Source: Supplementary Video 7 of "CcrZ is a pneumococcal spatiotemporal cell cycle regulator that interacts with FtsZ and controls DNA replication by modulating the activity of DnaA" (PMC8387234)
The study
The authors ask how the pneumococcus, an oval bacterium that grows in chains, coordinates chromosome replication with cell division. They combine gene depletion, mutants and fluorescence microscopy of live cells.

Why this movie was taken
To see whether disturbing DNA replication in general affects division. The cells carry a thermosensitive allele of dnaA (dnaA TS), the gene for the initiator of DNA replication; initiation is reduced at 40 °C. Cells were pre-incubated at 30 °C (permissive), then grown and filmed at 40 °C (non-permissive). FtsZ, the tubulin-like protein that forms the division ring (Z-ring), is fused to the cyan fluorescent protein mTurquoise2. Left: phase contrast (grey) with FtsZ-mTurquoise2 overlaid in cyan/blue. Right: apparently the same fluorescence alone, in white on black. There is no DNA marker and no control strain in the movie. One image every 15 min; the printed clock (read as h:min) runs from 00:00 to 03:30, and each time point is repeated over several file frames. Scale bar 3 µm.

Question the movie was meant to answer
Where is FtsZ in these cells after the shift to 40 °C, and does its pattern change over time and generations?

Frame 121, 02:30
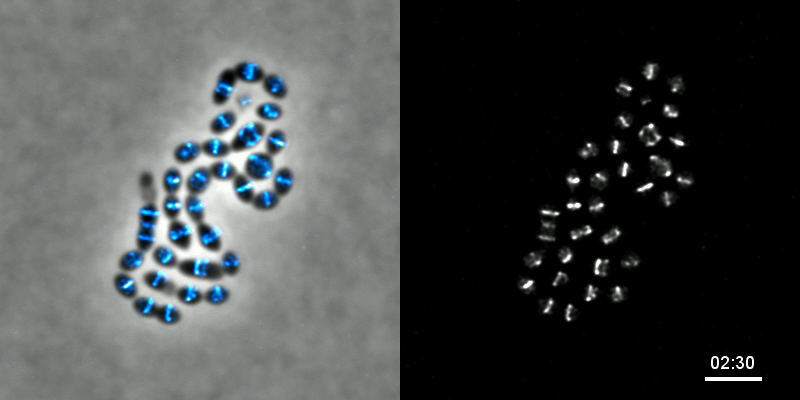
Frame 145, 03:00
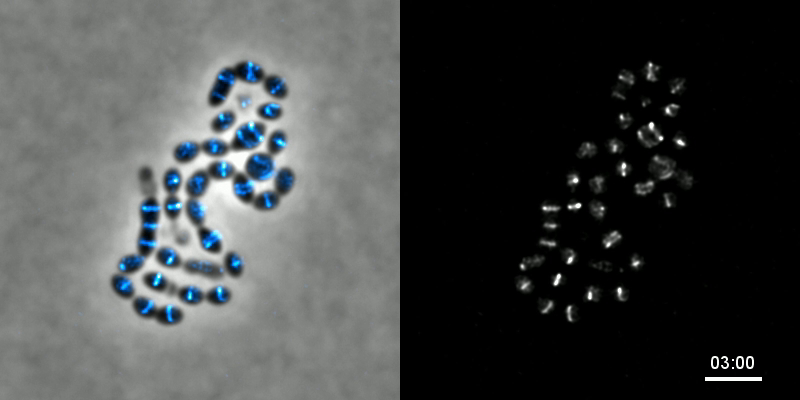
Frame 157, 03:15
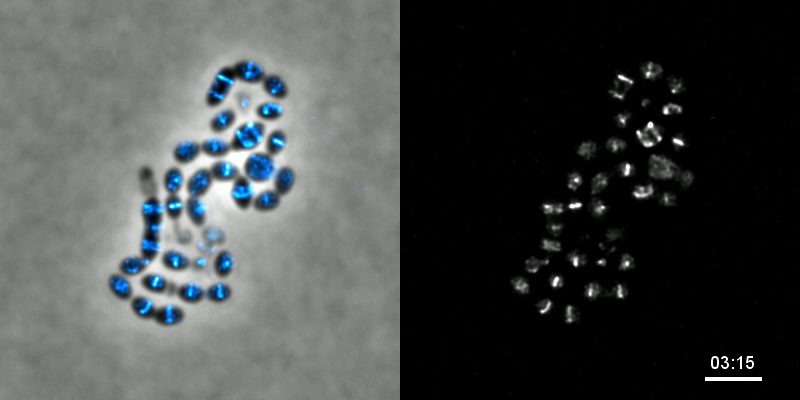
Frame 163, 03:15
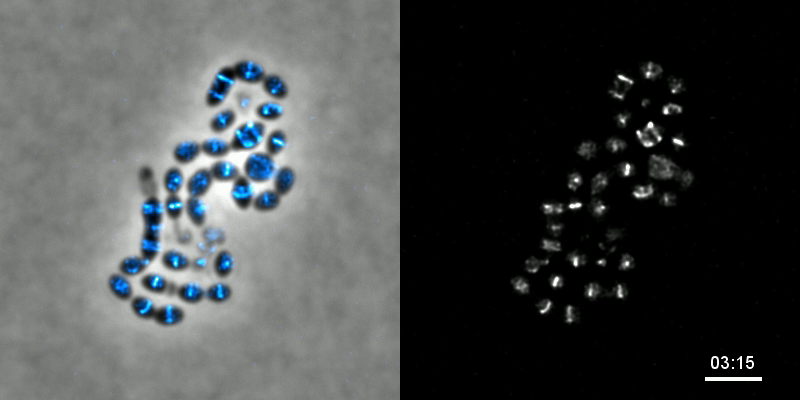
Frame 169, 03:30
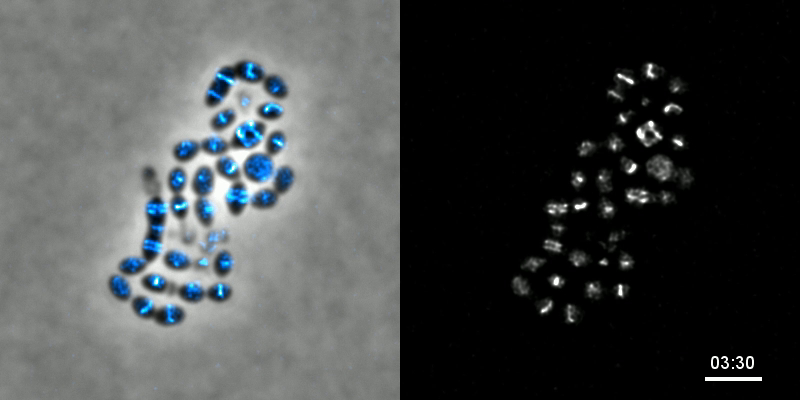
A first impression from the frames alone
FtsZ prepares the next relocation in both halves while the mother septum is stalled. Seen: at 02:30 the cell has an outer band in each half and a fainter central one. By 03:15 the central band is dimmer over a shallow waist that has not deepened, and by 03:30 each outer band is a parallel doublet. Known: FtsZ normally relocates to the daughter equators, and a doublet is an early step of the following relocation. Inference: the FtsZ relocation cycle may keep running while septation is blocked, giving a cell that carries two nested cycles. Alternatively the doublets are abnormal paired rings. Both halves changing together hints at a shared clock, or at guide rings such as MapZ that split regardless of septum closure.

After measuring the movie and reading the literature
Outer division rings double while waist stays shallow
In one long pneumococcus carrying a faulty DNA-replication starter, the division rings in both halves turned from single to double lines within half an hour while the middle of the cell stayed only slightly pinched; whether a wall had already closed there was not tested.

Three tests that the proposed meaning needs could not be run: a label showing whether the central wall was closed, a MapZ marker or later frames showing what the doublets become, and a film of normal dnaA cells at 40 °C. What follows concerns one cell.

The pneumococcus divides with an FtsZ ring at mid-cell, then moves FtsZ to the equators of the future daughters. The question is whether daughters can begin another round before the mother has split when replication initiation is impaired.

The reported pattern is there. The cell beside the first ghost has one ring at 01:30 and three bands from 02:30, and grows from 2.3 to 3.6 µm. Its outer bands are thin single lines at 03:00. By 03:15 both are twice as wide, but oblique or broken. At 03:30 both show two lines about 0.27 µm apart, while a neighbouring ring stays single. The lower pair does not converge at its ends, which argues against a tilted ring; the upper pair is bridged in the middle. A second elongated cell kept two separated bands to the end without doubling, so the count is 1 of 2.

The mother septum is slow in outline, not proven blocked. The waist stays near 12 px for an hour. Against a complete stall, the central FtsZ narrows somewhat, falls from its 02:45 value, and the waist brightens slightly. A comparison cell finished the three-band stage within one interval and its waist fell to 5 px. In the 30 °C film with normal dnaA I saw no such cell, but that film is neither matched nor equally sharp.

The parts are mostly known. In Lactococcus, FtsZ forms a doublet early in each cycle, and filaments with blocked septation carry several rings; that paper also states that pneumococcus overlaps its division rounds. Pneumococcal nascent rings leave the septum early, and elongated pneumococci with multiple or spiral FtsZ are known from other mutants. The source paper reports mislocalised FtsZ and aberrant septa, and cites continued Z-ring formation after replication arrest elsewhere; I found no doublets in both halves.

Two rivals stay serious. The doublets may be abnormal FtsZ in a failing cell: they lack the middle ring of the normal triplet, and a swollen cell nearby has a doublet too. Or a flat wall may already separate two ordinary daughters. Simultaneity needs no special clock, because sister halves are the same age.

Verdict: a real observation in one cell, plausibly overlapping division rounds; a new case of a known kind, cause and mechanism untested.

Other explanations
1. Abnormal paired, oblique or spiral FtsZ in a sick cell. For: oblique or broken bands at 03:15 and a bridged upper doublet at 03:30; another doublet at about (637,196) in a swollen cell at 03:30, peaks 6.5 px apart; cage-like FtsZ and lysis nearby, colony area nearly flat from 02:15. Against: similar spacing and timing in both halves. About 0.32.
2. Septum already closed by a flat cross-wall: two ordinary daughters, still joined, starting their own cycle. For: central FtsZ dimmer than at 02:45 and somewhat narrower, waist slightly brighter; phase contrast does not resolve cross-walls (established knowledge). Against: central band still present at 03:30; waist does not deepen, unlike cell A. About 0.21.
3. Tilted single rings, focus, motion or deconvolution. Against: lower lines do not converge at their ends at 03:30 and the neighbour stays single. For: tilt is not excluded at 03:15; the paper deconvolved images when appropriate, which could sharpen a broad band into two lines. About 0.05.
The shared clock is not needed: sister halves are the same age, and sampling is 15 min.

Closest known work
Nearest: PMC5965867 (opened), Lactococcus lactis. FtsZ ring becomes a doublet early in elongation, then three rings at constriction; methicillin filaments with septation blocked carry 3-5 FtsZ bands; lateral rings make secondary rings during filament reversion; it states that overlapping rounds of growth and division occur in S. pneumoniae. Same: doublets, several rings with blocked septum. Left as new: one pneumococcal dnaA TS cell with doublets in both halves while the outline waist is still shallow.
PMC6386697 (opened): pneumococcal nascent FtsZ rings leave the early septum with MapZ; FtsZ treadmilling continues when methicillin nearly stops the septal synthase. No replication block there.
PMC3983041 (opened): gpsB loss gives elongated pneumococci with FtsZ spirals that split into several rings; cites multiple non-constricted rings on GpsB depletion. Relevant to rival 1.
PMC8687745 (opened): EzrA overexpression gives elongated pneumococci with multiple FtsZ rings.
PMC5954120 (opened): MapZ ring splitting; asymmetric or helical FtsZ in pmp23 mutants.
PMC8387234: source, opened.

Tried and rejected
Image shift or motion blur: rejected, neighbour ring stays single. Repeated frames as independent evidence: rejected, 15 real time points. Tilted ring: rejected for the lower doublet at 03:30 only; not excluded at 03:15. Clean doublets already at 03:15: withdrawn, the bands there are broadened and oblique. Full septal block: not provable. Automated multi-ring survey: flags the focal doublets at 03:30, misses the broadened bands at 03:15 and pairs bands across swollen cells, so not used for rates. Cell B as completed-division control: rejected, it lysed by 01:30. Absolute brightness over time: display-scaled and partly saturated, not interpreted.

